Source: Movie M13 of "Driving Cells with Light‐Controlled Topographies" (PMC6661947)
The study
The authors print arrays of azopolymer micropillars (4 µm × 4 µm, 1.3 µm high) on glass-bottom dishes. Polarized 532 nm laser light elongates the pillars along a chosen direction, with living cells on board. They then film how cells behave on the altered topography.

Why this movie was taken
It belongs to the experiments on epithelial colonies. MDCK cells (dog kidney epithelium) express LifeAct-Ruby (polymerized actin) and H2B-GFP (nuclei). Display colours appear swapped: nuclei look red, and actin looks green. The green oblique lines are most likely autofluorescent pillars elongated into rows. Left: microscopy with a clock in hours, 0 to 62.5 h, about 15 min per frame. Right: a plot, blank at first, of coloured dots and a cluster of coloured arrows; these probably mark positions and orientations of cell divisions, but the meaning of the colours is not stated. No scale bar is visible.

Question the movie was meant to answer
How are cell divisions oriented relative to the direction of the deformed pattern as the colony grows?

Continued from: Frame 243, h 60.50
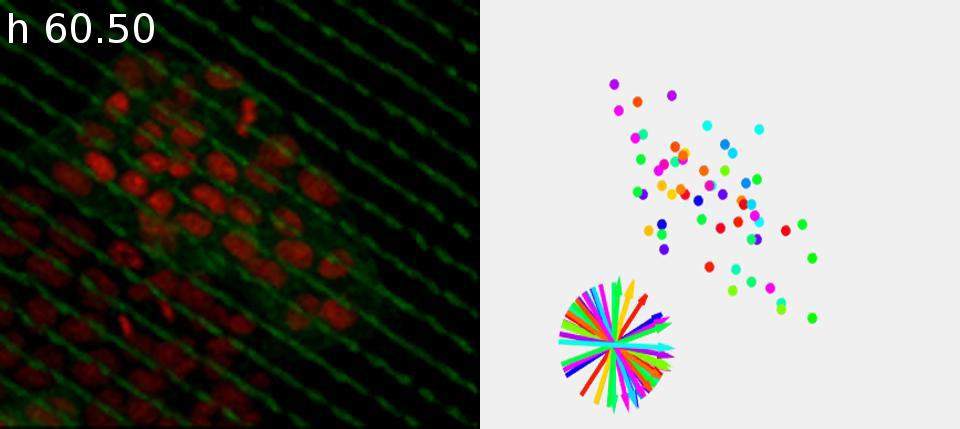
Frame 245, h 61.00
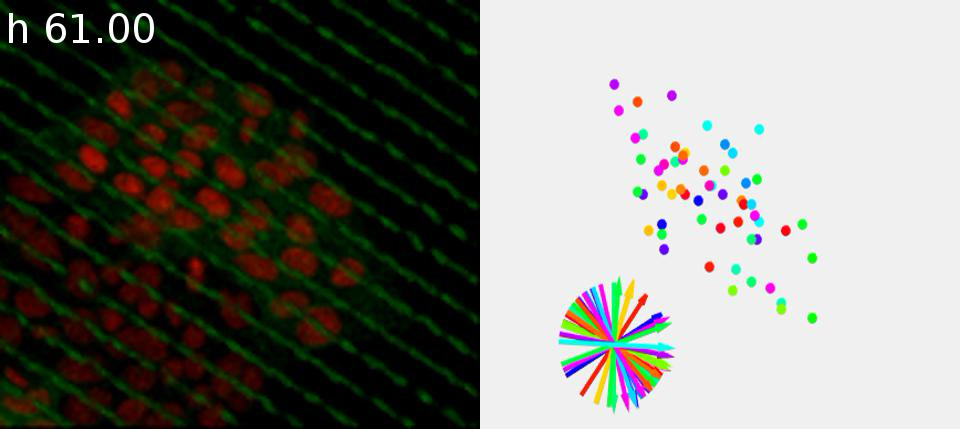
The last of the sixteen cells divides, completing the fourth round and bringing the colony to about 32 cells if my count holds. At the upper edge, the lumpy chromatin plate gives way within 15 minutes to two compact, widely separated sets by 60.75 h. They lie about 30° off the ridges, confirming the early-scored axis, so another division leans toward the topography without following it. By 61 h both daughter nuclei are dimmer, consistent with early decondensation, and lie slightly closer together and about 10° farther from the ridge direction.

This round took about 12 h, against roughly 8 h for the third, 4.5 h for the second and under an hour for the first, so synchrony is fading, probably as small differences in cycle length accumulate among relatives.

A neighbouring interphase nucleus meanwhile glides along the ridges, farther than most nuclei around it, suggesting that ridges can guide migration even where spindles deviate. Condensed chromatin near the border with the other colony goes unscored and probably belongs to that colony.

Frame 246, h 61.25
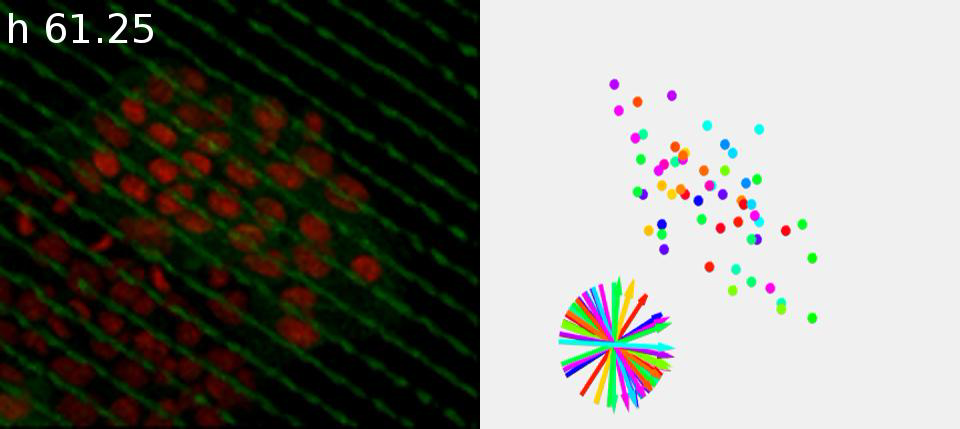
With the fourth round over, the colony moves as a connected sheet and adds no scored division. Within 15 minutes most nuclei in its middle and upper parts shift together, away from the neighbouring colony and toward open substrate, typically by 3–4 µm, about a third of a ridge spacing. The ridges stay in place, so this is cell movement and not stage drift. Nuclei near the right-hand free margin go farthest, up to about 6 µm, which suggests edge cells pull while cadherin junctions pass the motion inward; a push from the neighbouring colony is also possible, though its own nuclei show no matching advance yet.

The colony's average motion lies within about 20° of the ridges, so it could still be ridge-guided, but nuclei on the right-hand margin cross the ridges obliquely. One nucleus at the lower tip moves the opposite way, so the sheet also shears, and the line joining it to its neighbour turns by about 50°.

The colony's nuclei look like interphase nuclei, as expected soon after division. Near the border, bright compact chromatin changes position and form, but I cannot match it into sister sets.

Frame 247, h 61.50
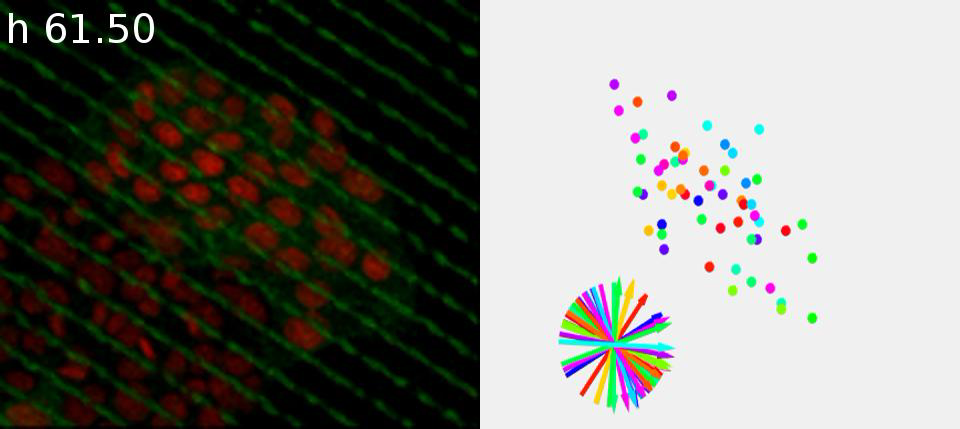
The colony keeps moving as a connected sheet toward open substrate, but now the cells behind the free edge are catching up. The ridges stay put, while several interior and border-side nuclei move obliquely across them by more than half a ridge spacing. Nuclei along the outer margin mostly advance about half as far, so some inner nuclei close up on the edge.

This reverses the earlier gradient. It fits edge cells moving first and tugging followers through cadherin junctions after a delay, but it also makes a push from the neighbouring colony harder to dismiss, since some of its nuclei shift the same way. Between the colonies, faint actin spans a nucleus-poor zone, perhaps cell bodies stretched behind the moving nuclei.

The lower-tip nucleus no longer moves oppositely and drifts slightly with the sheet, so the shear was brief. The colony's nuclei remain interphase-like and no division is added. A bright chromatin bar in the neighbouring colony again goes unscored.

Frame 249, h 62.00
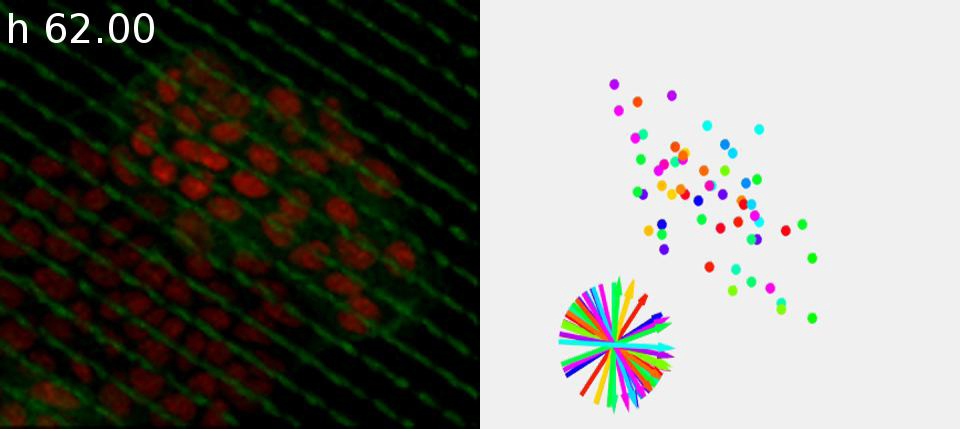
The colony still moves as a linked sheet toward open substrate, but its parts travel at different speeds, so it compacts as it goes. Central nuclei shift only slightly, while nuclei on the neighbour-facing left flank go further. The lower-tip nucleus, nearly still in the last interval, covers roughly one and a half ridge spacings, mostly in the first 15 minutes. On the left, two interphase nuclei close up until they touch, and this contact should not be read as a sister pair.

The neighbouring colony's nearest nuclei advance in the same direction by a comparable amount, and the nucleus-poor zone between the colonies narrows. This strengthens the case for a push, or for mechanical coupling across the contact, though pulling by the free edge can still contribute. The motion again crosses the stationary ridges obliquely, so at this density collective forces seem to outweigh contact guidance.

No division is added, as expected soon after the fourth round. A dim, diffuse border nucleus probably lies out of focus.

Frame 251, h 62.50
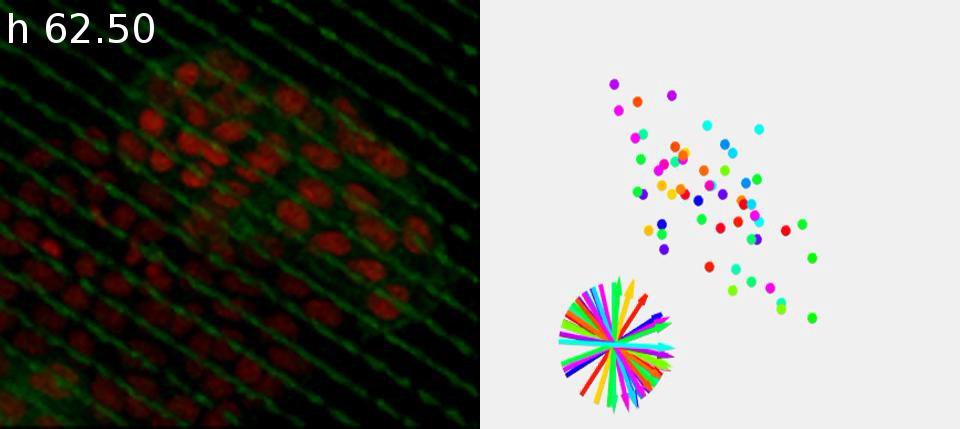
The colony ends the movie moving as a linked but uneven sheet, and its fastest region has changed. Nuclei in the lower-right half now advance obliquely across the ridges toward open substrate by up to about one ridge spacing, while several central nuclei barely shift and crowd with those arriving behind them. At the lower tip, two nuclei overlap and partly separate again, so cells probably slide past each other rather than divide. Some neighbouring-colony nuclei follow the same direction, so a push across the contact and traction at the free edge both remain possible.

The colony adds no scored division; a compact bright nucleus in the neighbouring colony is unscored. The completed record answers the question modestly: axes span nearly all directions, but 17 of the 29 scored lie within 30° of the ridges and only five more than 60° off, and the small island contributes much of that excess. Interphase nuclei meanwhile still lie mostly along the ridges, typically within about 10–12°. So topography probably keeps shaping cells in the crowded sheet, while spindles follow it closely only in the small island. Related, crowded cells are not independent tests.

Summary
A dividing MDCK cell places its daughters along its spindle axis, which is known to follow cell shape, adhesion and junctional cues acting through cortical pulling forces. Here two founders grew into one cohesive island on ridge-like pillars. They rocked around each other, exchanging ends and swinging back, then divided at 11 and 11.75 h. Successive rounds gave eight cells by 25.75 h, about sixteen by 43.25 h and about 32 by 60.75 h. Rounds one to four lasted about 0.75, 4.5, 8 and 12 h, so the relatives steadily lost synchrony. Nuclei enlarged before mitosis, and chromatin usually went from condensation to separated sets within one or two frames, then re-expanded.

Between rounds the cells reshuffled without dispersing, as migration within a junction-linked group would allow. Division axes stayed near the ridge direction through 36 h, then scattered as the island crowded, although interphase nuclei mostly kept pointing along the ridges. From 61 h, with no further division scored, the colony moved unevenly as a sheet toward open substrate, at first mostly along the ridges and then obliquely across them.

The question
The movie answers partly. Measured from the separating chromosomes, all six axes scored by 36 h lie within about 20° of the ridges, and so does the one unscored founder division (about 6°, 11 h). Of the 23 scored later, 11 lie within 30°, against about eight expected from random orientation (chance about one in ten), so the late bias is weak and possibly absent. The clearest late chromosome evidence is at 54.25 h (about 55° off) and 57.75 h (within about 5°). The plot marks each division one frame before its chromosomes part, and its arrows are slightly distorted relative to the microscopy. Elongated nuclei stayed typically about 10° off the ridges at 44–48.5 h and at 57.75–62.5 h, so crowding seems to uncouple spindles from topography rather than erase cell alignment. A junctional cue is plausible, because in MDCK cells E-cadherin contacts recruit LGN and turn spindles toward the contact [PMC5216124]. Cell outlines are too faint to test this, ridge signal complicates nuclear outlines, related cells are not independent, and undeformed pillars are not shown.

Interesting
First, founder nuclei showed changing clefts near ridges, visible at 0 h. Ridges may indent nuclei and alter chromatin or mechanosensing. Confidence is low: the azopolymer responds to green light, so pillars under the cell may simply dim H2B-GFP, and condensed chromosomes crossed by a ridge at 21.25 h also look notched. Confocal z-stacks with a far-red lamin label, on ridged and flat azopolymer, would test it.

Second, two close neighbours divided nearly parallel at about 54.75–55 h, 75–80° off the ridges. Shared tension or packing could override topography. The orientations are fairly certain, but the cause is not. A membrane marker with LGN/NuMA imaging, laser cuts of nearby junctions and comparison with randomly paired divisions would separate a shared cue from chance.

Third, from 61.25 to 62.50 h the sheet's motion turned from mostly along the ridges to obliquely across them, while some of the neighbouring colony's nuclei came to move the same way. In other epithelia, topography can guide a spreading sheet along its features and slow it across them [PMC3504005], so here collective forces may have overridden that guidance, through edge traction, a push from the neighbour, or both. The movement is well supported; its driver is uncertain. Traction-force microscopy, ablating the contact and imaging isolated colonies of equal size would help distinguish these.

